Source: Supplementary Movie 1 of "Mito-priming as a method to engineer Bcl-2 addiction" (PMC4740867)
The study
The authors make cell lines that co-express a pro-apoptotic BH3-only protein and an anti-apoptotic Bcl-2 protein from one construct, then add BH3 mimetics, drugs that bind and inhibit anti-apoptotic Bcl-2 proteins, and follow what the cells do.

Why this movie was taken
It is part of the first test of the method. SVEC cells (a cultured mouse line) stably express eGFP-tBID together with BCL-xL and are treated with 10 µM ABT-737, a BCL-2/BCL-xL-targeting BH3 mimetic. Single panel from an IncuCyte live-cell imager: cells in grey transmitted light, green overlay for SYTOX Green, a dye that is excluded by cells with an intact plasma membrane and labels those that have lost it. eGFP-tBID is also green; whether it contributes visibly here is not stated. Scale bar 400 µm. The printed clock runs from day 0, 0:00 to day 0, 9:00 over about 55 frames (about 10 min apart); the caption instead says every 5 min for 21 h. No untreated control is shown.

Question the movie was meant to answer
Does cell viability change after ABT-737 is added, and if so when, in how many cells, and how uniformly across the field?

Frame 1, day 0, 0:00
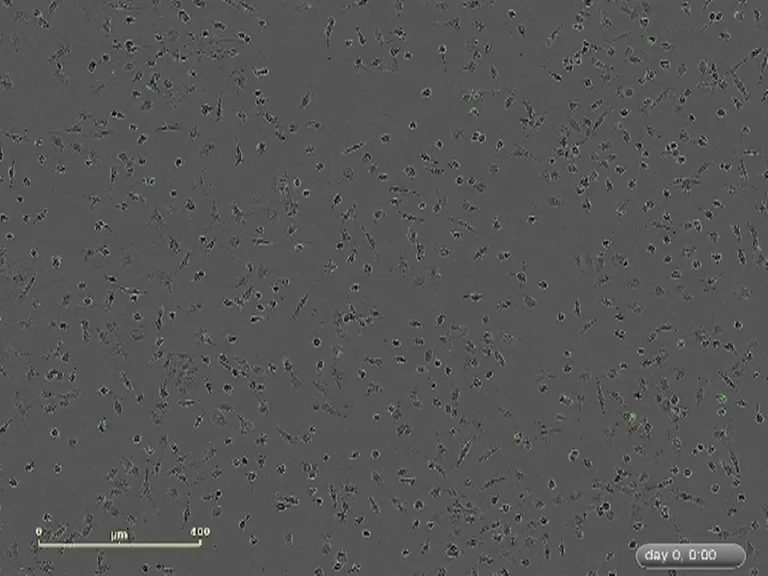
These SVEC cells live with a death signal held in check. Each should carry eGFP-tBID, a BH3-only protein that can activate BAX and BAK to permeabilise the mitochondrial outer membrane, alongside BCL-xL, whose surface groove captures tBID's BH3 helix and also restrains activated BAX and BAK. From other work, ABT-737 occupies that groove, so it should free tBID and let BAX/BAK pores release cytochrome c, which drives apoptosome assembly and caspase activation. In culture, with no phagocytes to clear them, apoptotic cells eventually lose plasma-membrane integrity, and only then can SYTOX Green reach their DNA. The dye therefore reports a late step, hours or minutes behind mitochondrial commitment.

At clock zero the restraint appears to hold: among many hundreds of cells, only about four or five carry a clear signal, probably background death. Because nearly all the others are dark, eGFP-tBID contributes little visible signal at this display setting, so new bright cells should mostly mean SYTOX entry. The culture is subconfluent, mixing flat, spindle-shaped and compact rounded cells. The rounded ones exclude dye, but they could be incompletely spread, dividing or already contracting in early apoptosis; one frame cannot separate these, nor show how long the drug has been present.

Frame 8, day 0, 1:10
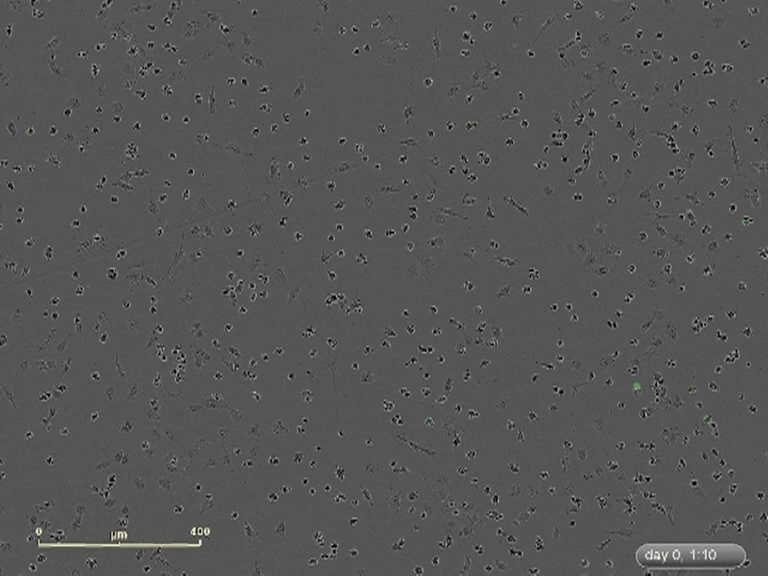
Many SVEC cells now contract and round up while their plasma membranes still exclude SYTOX Green. From about 0:40 compact, lumpy cells multiply across the whole field, and by 1:00 to 1:10 they outnumber the spindle-shaped cells, though scattered spread cells remain. Dye-positive cells stay rare among roughly 600: one stays bright, and only about half a dozen to a dozen faint ones have joined it, mostly from about 1:00.

That order and speed fit early apoptosis. In the paper's companion movies of the same line at the same dose, SMAC leaves the mitochondria within about 10 to 20 minutes, and annexin V binding climbs over about 25 minutes, just before cells collapse. Probably ABT-737 has displaced tBID and active BAX/BAK from BCL-xL here too, and caspases are at work; in other cells they cleave ROCK1, driving actomyosin contraction [PMC11139034]. Neither mitochondrial release nor caspase activity is imaged here, and without an untreated control, handling stress could contribute. Many cells look flatter at 0:20 than at zero, but contrast dips field-wide, even in cells that stay compact, and recovers by 0:30, so this does not show that early rounding was reversible.

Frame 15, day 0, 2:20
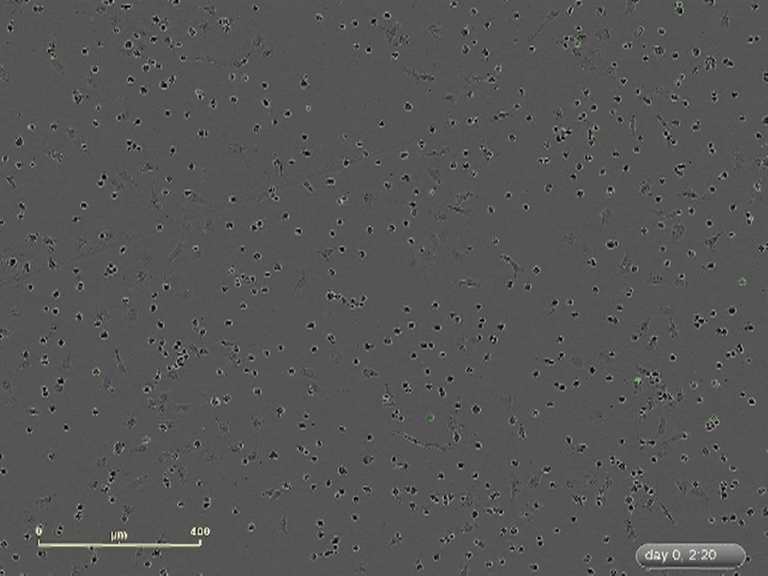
The SVEC cells now hold a contracted but still sealed state, with the bulk of the population between rounding and membrane failure. Cells that were lumpy at 1:10 mostly become smoother, compact spheres by 2:00 to 2:20. Most stay in place, with no sign of general respreading, while a minority remains flat or spindle-shaped. Such lasting rounding in so many cells is hard to explain by mitosis or brief handling stress, and strengthens the apoptotic reading. The smoothing probably marks the end of a blebbing phase, although a focus shift could also sharpen the outlines.

SYTOX still enters only a handful of cells. Some faint positives recur in the same places, so they are probably truly permeable; their flicker is likely optical, since DNA-bound dye should not come and go. Probably caspases are dismantling these cells while their plasma membranes remain intact, so scarce dye does not mean the population is healthy.

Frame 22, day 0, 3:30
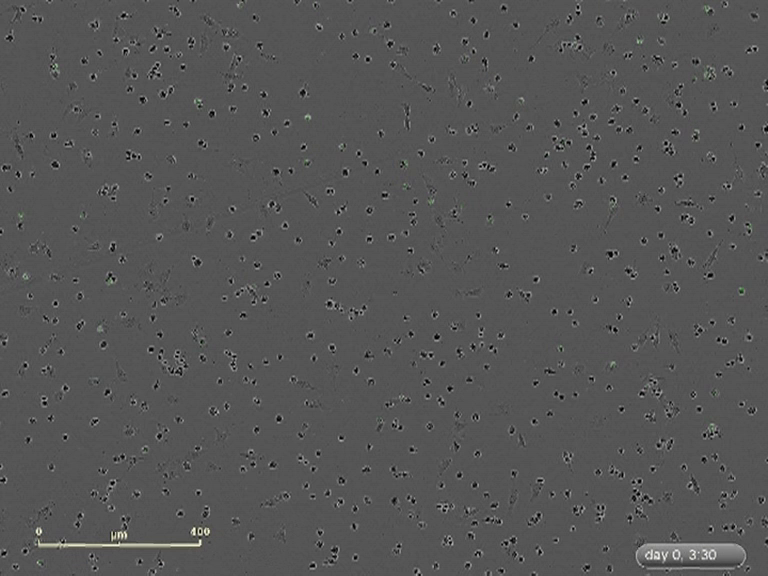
The SVEC population is still mostly contracted but sealed, while its slower members join in one by one. Beside the densest cluster of rounded cells, a branched, spread cell holds its shape until about 2:40, breaks into lumps by 3:00 and is compact by 3:30. On the other side of the cluster, a spindle cell behaves differently: it flattens by 2:50, narrows at 3:00, stretches out again at 3:10 to 3:20 and flattens once more by 3:30, all without dye. Reversible reshaping of this kind suggests a living, motile cell. Such different timing in a shared drug bath probably reflects cell-to-cell differences in the tBID to BCL-xL balance or in downstream caspase activity, though neither is measured.

Membrane failure is perhaps just starting: new SYTOX positives, several persisting over successive frames, are scattered across the field, roughly one to two dozen and mostly faint among hundreds. Scattered onset suggests cell-autonomous failure rather than a spreading wave. One positive in the lower centre fades between 2:40 and 3:20 although its compact body stays in place, so visible dye can fade without the cell detaching or resealing, and counts need not accumulate perfectly.

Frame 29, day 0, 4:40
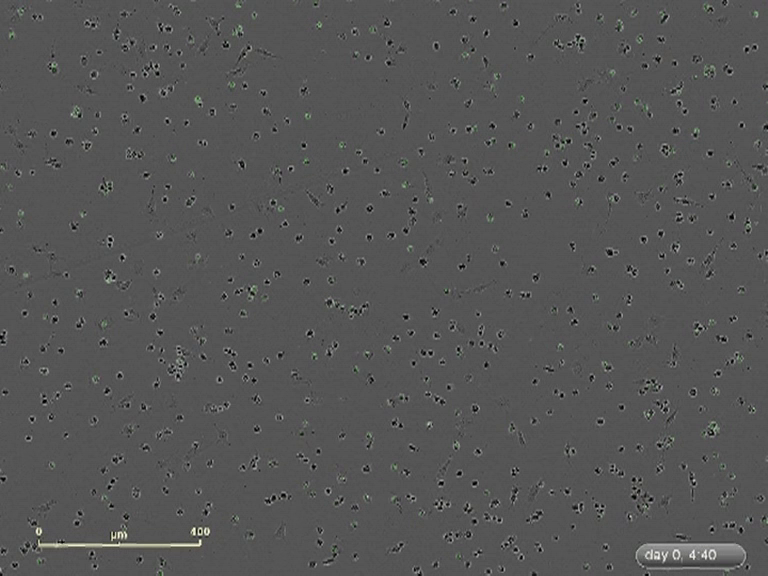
The SVEC population is moving from contraction into plasma-membrane failure. SYTOX-positive cells rise from one or two dozen to roughly 70 to 120, or about one in six, most evidently after about 4:00, and they lie among rounded neighbours that still exclude dye. Many are faint, and the bright positive near the right edge has dimmed by 4:40, so the count is approximate. Still, the rise recurs across frames and exceeds flicker.

The positives are mostly compact cells, as expected if sealed apoptotic bodies are now losing integrity hours after contraction. In other cells, caspase-3 cleavage of GSDME [PMC8720079] or NINJ1-driven rupture [PMC9754625] can open the membrane; neither route is tested here. Permeable cells are commoner toward the upper right, about a quarter there against fewer than one in twenty at the lower left, so local conditions may set the pace. Within clusters, though, sealed and permeable cells are mixed, which favours each cell running its own clock.

A minority holds out: a spindle-shaped cell on the right stays spread and dye-free throughout, and another near the right edge looks more elongated by 4:40. Such cells may carry little tBID or more anti-apoptotic protein that ABT-737 binds poorly, such as MCL-1.

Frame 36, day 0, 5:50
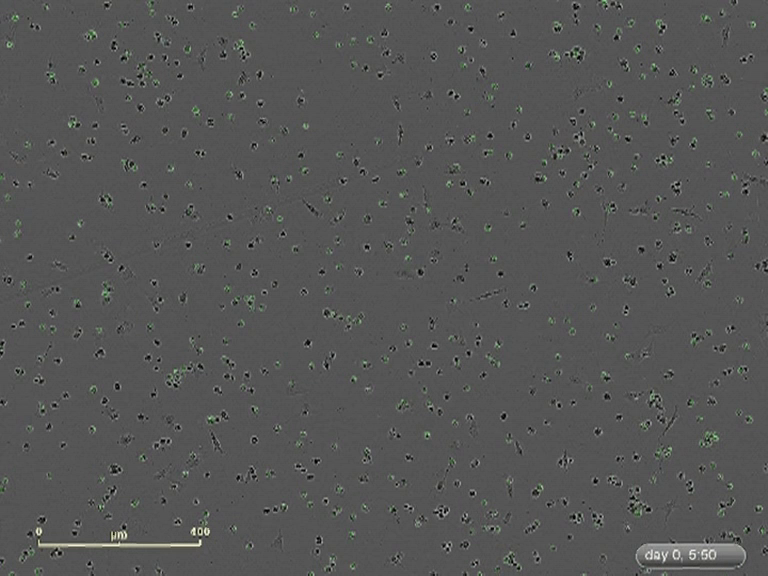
Plasma-membrane failure is now spreading through the contracted SVEC population, while a few late cells are only beginning to contract. SYTOX-positive cells increase steadily, from about one in six at 4:40 to roughly 200 to 280, about two in five, by 5:50, although most cells still exclude the dye. New positives persist among dark neighbours, even within the same clumps, so a general brightness change cannot explain the rise. Most positives are compact cells, consistent with leakage following rounding by several hours.

One former holdout, left of centre, shows the earlier step: it is still elongated at 5:00, begins to draw in at 5:10, has pulled into a rounded body by 5:20, and shows at most a trace of dye at 5:50. Some resistance was therefore only delay, probably reflecting later BAX/BAK activation or slower caspase engagement. A spindle-shaped cell nearby and several others stay spread and sealed, so true survivors cannot yet be told from slower responders. Widespread contraction followed by scattered leakage suggests that death commitment is more synchronous than final membrane rupture.

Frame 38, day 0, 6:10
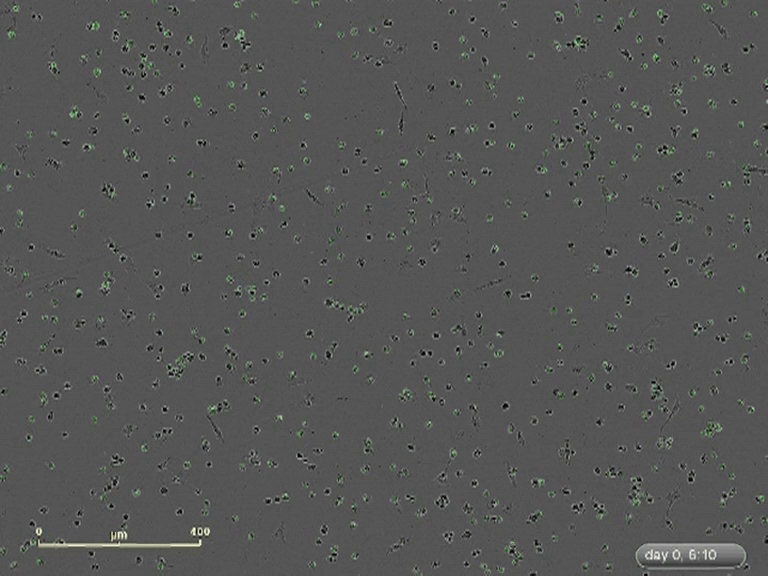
Plasma-membrane failure keeps advancing over these 20 minutes: while compact SVEC cells keep their positions, SYTOX-positive cells climb from about two in five to nearly half, a gain of roughly 15 per cent that is carried through each successive frame and so exceeds flicker. In the central chain of rounded cells, some remain largely dye-free beside permeable neighbours, so membrane failure is still settled cell by cell.

The informative cells are the holdouts, which are still remodelling. Near the top centre, a short spindle cell lengthens step by step until its tip lies against the elongated cell below it, and left of centre the cell beside a dye-positive clump becomes longer and thinner while remaining dye-free. Extension by the first cell implies a working cytoskeleton and energy supply, so it is probably alive, with most of its mitochondria still functional. The thinning of the second is ambiguous: it could be migration or retraction before rounding. Neither change shows whether these cells will survive.

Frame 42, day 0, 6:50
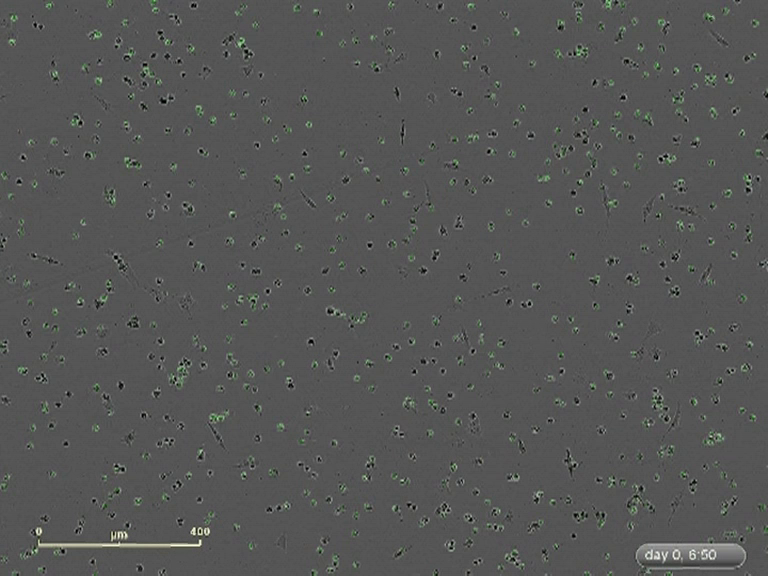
Plasma-membrane failure is advancing at close to its fastest pace: SYTOX-positive cells rise from nearly half at 6:10 to about three in five by 6:50, and several mostly dark clumps fill in, though more than a third of cells still exclude the dye.

The minority of sealed cells is behaving differently. Left of centre, a compact, dye-free cell loosens by 6:30 and lies flat and irregular by 6:50. It had been flat until about 5:20 and compact only from about 5:40, so it never belonged to the early contracted majority. Rounding for under an hour and then respreading without dye suggests mitosis or a reversible contraction, although two daughters are not resolved; it says little about rescue from committed apoptosis. A spindle cell nearby lengthens until 6:30, then shortens again without taking up dye, as a living, motile cell would.

Near the top centre, the upper spindle cell has withdrawn by 6:30 and stays out of contact with its neighbour at 6:50. Its earlier extension therefore did not last, and this retraction could be motility or the start of late apoptosis.

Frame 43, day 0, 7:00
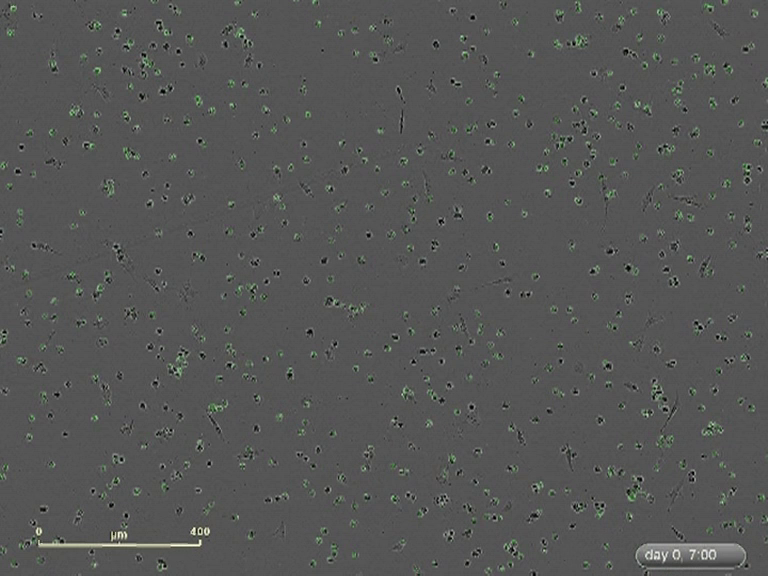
Over these 10 minutes, the visible activity is mainly in the sealed minority, while the contracted SVEC majority shows no clear rise in SYTOX entry beyond flicker. Many compact cells remain dye-free beside permeable ones, so final membrane failure is slow and uneven.

Near the top centre, the upper spindle cell again sends a thin process toward the cell below and nearly or fully closes the gap seen at 6:50, while both remain dye-free. Reversing a retraction so quickly favours motility over the late apoptosis I raised earlier, and probably means actin turnover and ATP supply persist.

Below the central chain of rounded cells, a small dye-free cell that was dark and compact until 6:40 becomes flatter and more irregular beside a compact neighbour. It could be respreading, but a corpse losing its contents and form before the dye enters would look the same. Farther to the lower left, an elongated cell next to a dye-positive one looks shorter and lumpier, perhaps contracting late. Both changes rest on one or two intervals, and a focus shift could mimic them.

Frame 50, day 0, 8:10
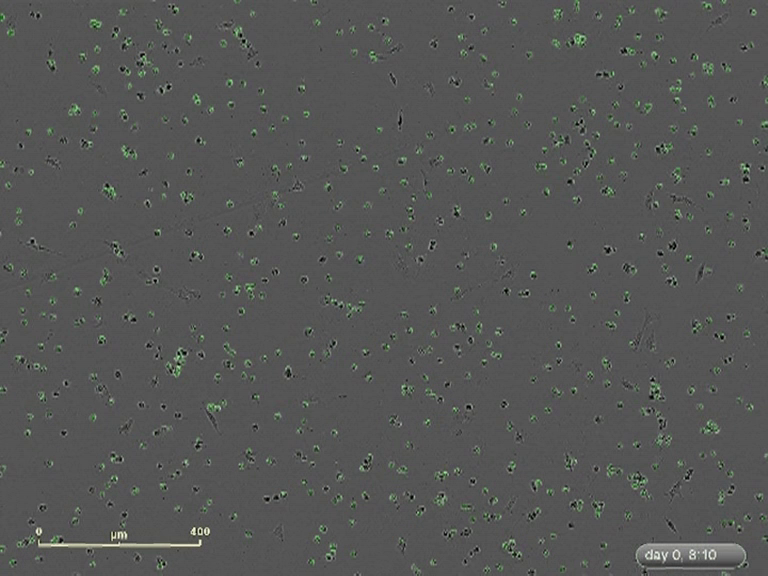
Plasma-membrane failure keeps advancing through the contracted SVEC cells, and two long-spread holdouts now collapse. SYTOX-positive cells rise gradually, with several clumps in the lower right filling in, so by 8:10 about three-quarters or slightly more of the compact cells carry dye. The small cell that had flattened below the central chain breaks into lumps at 7:10 and takes up dye from about 7:20, so it was failing rather than respreading.

In the lower right, a spindle cell breaks into lumps by 7:10, is compact by 7:20 and shows dye by 8:10. If that dye is its own rather than a neighbour's, it went from contraction to leakage in about an hour, against several hours for many early responders. Nearby, the spindle cell that had resisted since at least 4:40 shortens from about 7:40 into a dark, lumpy, sealed body. Its resistance was probably delay, perhaps from slower BAX/BAK activation.

Other cells behave as if alive: toward the right edge, thin cells broaden into flat, dye-free shapes, and the respread cell left of centre stays flat, supporting recovery from its brief rounding. The top-centre pair separates again by 7:30, both cells shorter, leaving their fate open.

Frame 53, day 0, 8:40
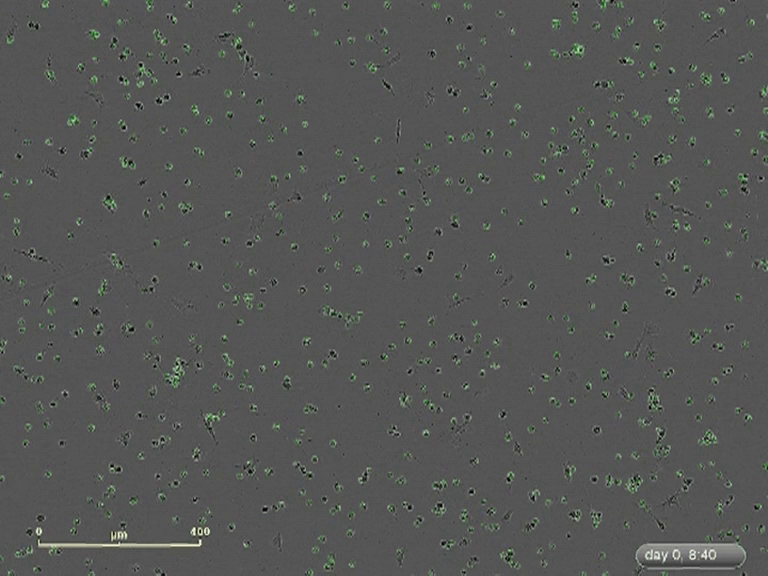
Final membrane failure is slowing to a modest creep, and the survivors now provide most of the activity. Across the field, SYTOX-positive cells increase little beyond flicker, with roughly four in five cells now permeable. The clearest local gain is in the dense chain at the upper right, where several rounded cells that excluded dye at 8:10 look positive by 8:40. Some contracted cells are still sealed, so the rupture of cells that probably committed hours ago remains unfinished.

The dye-free minority keeps remodelling. Left of centre, the respread cell becomes broader and angular by 8:30, then elongates again. A triangular cell above it loses its corners and stretches out. The top-centre pair stays separate; the upper cell is compact at 8:20 but long again by 8:40, arguing against collapse. These reversible changes suggest working actin and ATP supply, probably because BAX/BAK stay restrained.

In the lower right, two neighbours now differ. The holdout that collapsed by 8:10 stays short and lumpy, and by 8:40 dye shows in it or in a cell pressed against it. Below it, a separate short, dark spindle cell lengthens by 8:20, shortens, then extends a thin process without dye, as a motile cell would.

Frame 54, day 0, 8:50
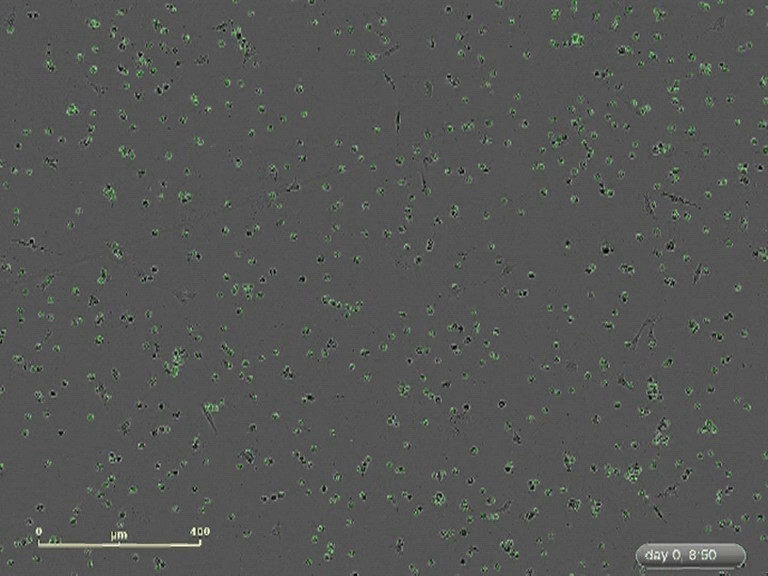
Over these 10 minutes the contracted SVEC majority barely changes. After allowing for a small shift of the whole field, the compact cells keep their positions relative to one another, and SYTOX-positive cells show no rise beyond flicker. Sealed cells still sit beside permeable ones, so final membrane failure remains slow and incomplete.

The dye-free minority is still remodelling. The respread cell left of centre pulls in from its elongated form to a shorter, angular one. At the upper right, a spindle cell becomes broad and roughly triangular, and near the right edge a flat cell opens into two long processes. Above and to the right of the respread cell, the holdout that has switched between spindle and triangular shapes for over an hour changes from a lumpy form to a more triangular one; it is a motile cell reshaping, not a corpse respreading.

The lower-right spindle cell loses most of the thin process it had just extended, while its body stays elongated and dark. Its shape changes therefore continue in both directions, favouring motility. Probably these cells retain enough mitochondrial function to power actin turnover, but their eventual survival is unresolved.

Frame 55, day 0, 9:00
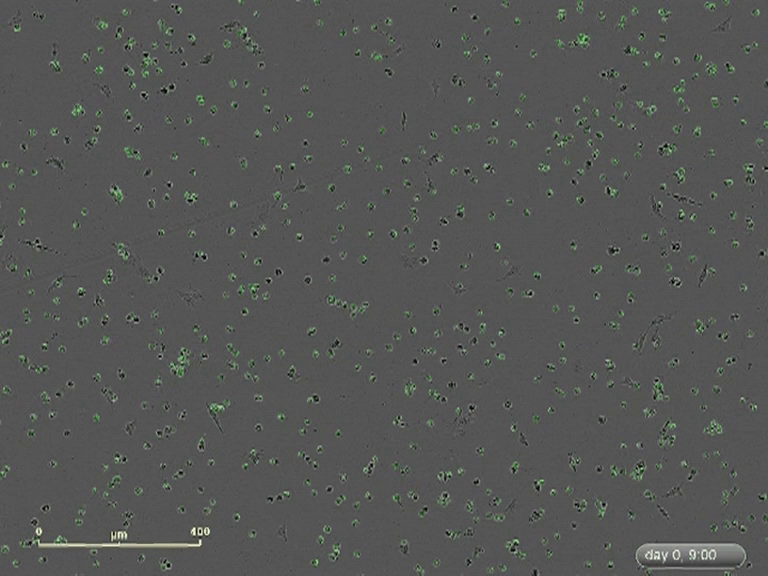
The last ten minutes leave the contracted SVEC majority essentially unchanged: once the shared shift of the field is discounted, compact cells keep their arrangement, and SYTOX entry does not rise beyond flicker. About four in five cells are permeable, with sealed rounded cells still beside them.

The sealed minority keeps reshaping. Toward the left edge, an elongated cell beside a dye-positive one extends a thin process, and a flat cell left of centre broadens into several points, probably using intact actin turnover and ATP supply. At the top centre, the upper spindle cell is no longer seen stretched out; a compact body lies near its former upper end. The same cell was compact at 6:30, 7:30 and 8:20 and re-extended each time without clear dye uptake, so another motile retraction is more likely than apoptosis, though a single frame cannot settle it.

By 9:00, viability has fallen broadly but unevenly: contraction came early and widely, leakage hours later and cell by cell. This fits BCL-xL inhibition releasing tBID, but without an untreated control the movie alone cannot attribute the death to ABT-737.

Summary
SVEC cells carry eGFP-tBID, a BAX/BAK activator, held in check by BCL-xL. From other work, BH3 mimetics of this class fill BCL-xL's groove and displace tBID [PMC6414199], freeing it and BAX/BAK to permeabilise mitochondria and launch caspases. None of these steps is imaged here; the movie shows their probable consequences. In the paper's companion movies of the same line and dose, SMAC leaves mitochondria within about 10 to 20 minutes and annexin V binding climbs over about 25 minutes, just before cells collapse.

At 0:00 only four or five cells of about 600 are clearly SYTOX-positive. From about 0:40 cells contract across the field, and by 2:00 to 2:20 most are compact, smooth and still sealed, probably with caspases already active. Plasma membranes fail later: one or two dozen cells are positive at 3:30, roughly 70 to 120 at 4:40, about two in five cells by 5:50, three in five by 6:50 and three-quarters or slightly more by 8:10. The rise then slows, reaching about four in five by 9:00. A spread, dye-free minority keeps changing shape, probably retaining working actin and ATP supply.

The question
Yes, viability falls, but the movie answers only partly. Contraction is widespread by 1:10 to 2:20; SYTOX entry starts around 3:30, climbs clearly from 4:00, is steepest between about 4:40 and 7:00, and reaches about four in five cells by 9:00 (compare 0:00, 3:30, 5:50, 6:50 and 9:00). Death is field-wide but asynchronous: permeable cells sit beside sealed ones, with no sharp front. It is not perfectly even: at 4:40 about a quarter of cells at the upper right are positive against fewer than one in twenty at the lower left, a difference that mostly closes by 9:00; uneven focus could contribute. Counts are estimates, because many positives are faint and some fade and return. Without an untreated control, ABT-737 cannot be credited as the cause. The drug-addition time is not shown, and the caption's frame interval and duration disagree with the clock, leaving absolute timing uncertain.

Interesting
1. Contraction sweeps most cells within about two hours, whereas SYTOX entry is spread over more than five, with its midpoint near 5:50. Death commitment may be synchronous and rupture a separate, variable step. I am fairly confident of the lag, not its cause. Test: track single cells with cytochrome c and caspase-3 reporters plus SYTOX, with caspase inhibition and NINJ1 or GSDME loss.

2. Spread, dye-free cells keep remodelling to 9:00, as at the top centre, in the lower right and near the right edge. They may have little tBID or more MCL-1. A companion movie shows eGFP-tBID varying many-fold between cells, and one cell with diffuse rather than mitochondrial signal outlasting its collapsing neighbours, so level or targeting could matter. Persistence is clear; long-term survival is not. Test: sort by eGFP level and pattern, add an MCL-1 inhibitor, and follow regrowth.

3. A cell left of centre is flat until about 5:20, compact from 5:40 to 6:20, and flat again from 6:50 to the end without dye. This late, brief rounding suggests mitosis or a reversible contraction more than recovery from committed apoptosis. Confidence in the shape change is moderate, in its cause low, and it is one cell. Test: a caspase-history reporter with a chromatin marker, with and without drug.

